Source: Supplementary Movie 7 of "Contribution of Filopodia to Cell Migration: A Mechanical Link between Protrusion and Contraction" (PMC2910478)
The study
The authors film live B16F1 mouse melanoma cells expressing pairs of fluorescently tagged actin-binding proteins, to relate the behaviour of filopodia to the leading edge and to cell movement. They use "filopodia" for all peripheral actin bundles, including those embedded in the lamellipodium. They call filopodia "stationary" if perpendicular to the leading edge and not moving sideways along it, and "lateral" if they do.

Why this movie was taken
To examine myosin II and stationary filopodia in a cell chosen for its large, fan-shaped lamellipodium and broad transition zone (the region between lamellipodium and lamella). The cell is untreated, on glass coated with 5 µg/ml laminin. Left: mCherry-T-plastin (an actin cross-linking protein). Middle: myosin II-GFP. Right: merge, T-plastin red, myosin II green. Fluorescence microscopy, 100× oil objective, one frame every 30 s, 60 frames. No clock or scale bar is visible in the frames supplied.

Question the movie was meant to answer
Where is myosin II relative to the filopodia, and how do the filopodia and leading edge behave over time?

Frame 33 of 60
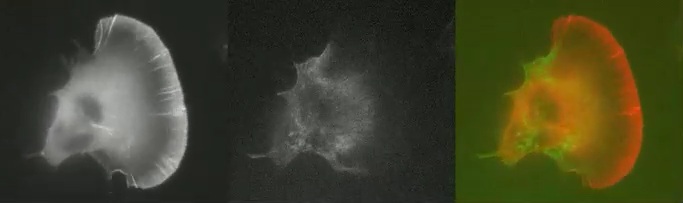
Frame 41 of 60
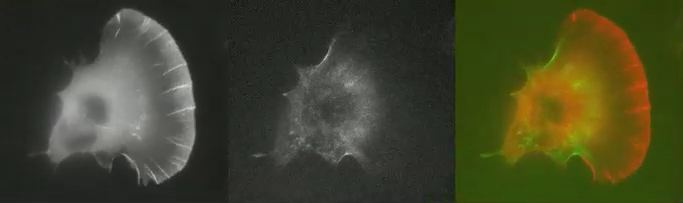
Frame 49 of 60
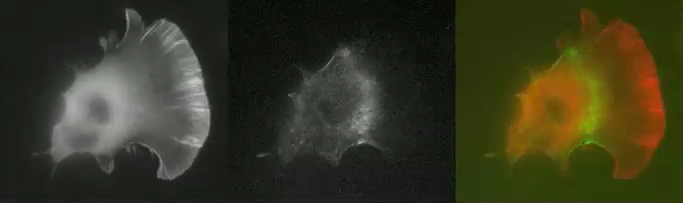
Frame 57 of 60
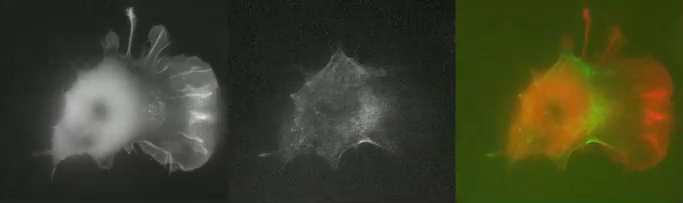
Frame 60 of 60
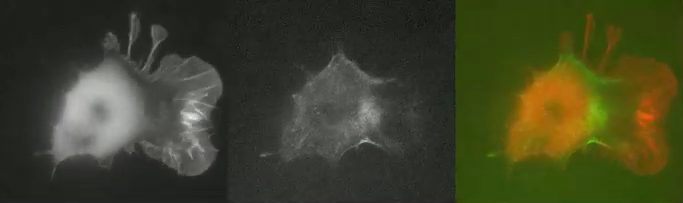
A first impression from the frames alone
T-plastin puncta and the condensed myosin II band appear at one border in alternation, twice. Seen: T-plastin puncta gather from about frame 39 and form a line parallel to the leading edge at frames 43-44, following a period of diffuse myosin II (frame 41). They fade by frames 46-48 as myosin II condenses into a bright crescent at about the same location (frames 48-51). The order then repeats: puncta peak at frames 54-57 while the crescent loses contrast, and they are almost gone by frames 58-60 as myosin II gathers again into a dense patch. The notes record both elements but not the alternating order. Established: myosin II can disassemble or compact actin at the lamellipodium-lamella border. Inference: T-plastin-rich foci may be precursors, such as compacted network, ventral foci or new adhesions, on which myosin II filaments then assemble while T-plastin is lost. Two cycles in one cell are suggestive only; a focus change or a dorsal fold could mimic puncta.

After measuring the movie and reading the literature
Plastin dots come and go near myosin
In one crawling melanoma cell, dots rich in an actin-bundling protein appeared in three bouts, and a nearby zone of motor protein brightened clearly after two of them, but focus changes explain part of this and the one other cell that could be tested did not alternate.

The tests that the proposed mechanism needs came out against it or could not be run. The one other T-plastin/myosin movie measured does not alternate (0 of 1; detrended r = +0.38). Constant-focus TIRF, actin and adhesion markers in this cell, and blebbistatin were not available.

What is seen is narrower. In one fan-shaped B16F1 cell, T-plastin dots appear behind the lamellipodium in three bouts, at about frames 29-33, 40-45 and 53-57; the first reader listed two. Myosin brightness is broadly opposed: detrended r = -0.71, exploratory surrogate p = 0.011. A clear myosin rise follows two of three bouts: from about 60 to 86, and from 71 to 88. After bout 3 the sector peak stays at 69-71, though a small patch rises from 96 to 110.

Several measurements count against a cycle. Myosin is also low in frames 24-28 with few dots. Positive correlations are equal at about -6 and +7 frames, so which comes first is unknown. Dots carry no matching myosin enrichment. They lie at the myosin half-maximum border in only one of three bouts. Cutting the range to frames 33-58 weakens the shift test to 0.08.

Focus is a serious confounder. Front-edge sharpness follows myosin (r = +0.75) and opposes dots (r = -0.59); correcting for sharpness leaves r = -0.42. Yet bout 2 fades during frames 45-48 while the front edge is equally sharp, so focus does not clearly explain everything.

Dots themselves look ordinary: they appear in three of three other movies known to carry T-plastin. In Movie 2 they coincide by eye with actin, line up at the transition zone, and vanish and return with focus. In Movie 5 they number 81-141 in sampled frames.

The source paper does not report transition-zone dots in the text read, nor in Figure 7, the figure of this experiment, or Figure 4. The nearest paper opened describes ventral actin spots and waves, including in B16-F10 cells, with integrin waves that become more frequent under blebbistatin in U2OS. What remains new is the three-bout timing against myosin in this single cell.

Best reading (inference): common T-plastin/actin foci, seen intermittently, with focus and shape changes contributing to the alternation. Antagonism is possible in this cell; the myosin-precursor role is not supported.

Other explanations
1. Real antagonism of focal actin and myosin II (about 20%). For: anticorrelation in 1 cell, partial r = -0.42. Against: 0 of 1 other cell; low myosin with few dots in frames 24-28; no clear myosin recovery after bout 3.
2. First reader's precursor model (about 5%). For: bout 2 dots and the crescent of frames 49-52 lie within a few pixels. Against: clear myosin rise after only 2 of 3 bouts, symmetric lags, no enrichment at dots, inconsistent position.
3. Focus alone (about 10%). For: sharpness steps at 32 and 54. Against: dot loss in frames 45-48 with an unchanged front edge. Rear sharpness rises at frame 47, so it is not excluded.
4. Compression artefact as sole cause: very unlikely; dots persist between frames and occur in Movies 2 and 5.
New adhesions, endocytic patches and dorsal folds are untested identities.

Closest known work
PMC3206032 (opened, passages) is nearest: ventral F-actin waves as spots, moving spots and wavefronts, in cells including B16-F10; in U2OS, blebbistatin enhanced integrin-wave frequency. Same: transient actin foci away from the edge in a B16 line. Differs: TIRF, no T-plastin and no alternation with a myosin II band in the passages read. PMC8257523 (opened, passages): plastin in actin patches, endocytosis and podosomes; no such timing. PMC2535565: search abstract only. Source PMC2910478: opened, not mentioned. Left as new: only that T-plastin foci came in three bouts in one B16F1 cell, opposed to myosin brightness in that cell.

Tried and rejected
Tests needed but not possible here: TIRF or z-stacks at constant focus (dot height), actin and adhesion markers in the same cell, blebbistatin, many cells. Test that came out against: the alternation in Movie 5.
First nucleus track drifted and was discarded; redone. First focus script failed; rerun. Dot-level myosin enrichment: none. Front speed versus dots: r = -0.06. Rear-tail T-plastin sharpness is high in bout 1 but not in bout 2, so no single focus change explains all bouts. The detector finds many dots in Movie 5 at a higher threshold (9), so its negative correlation test is informative, although the merge is clipped and the band mask was limited.

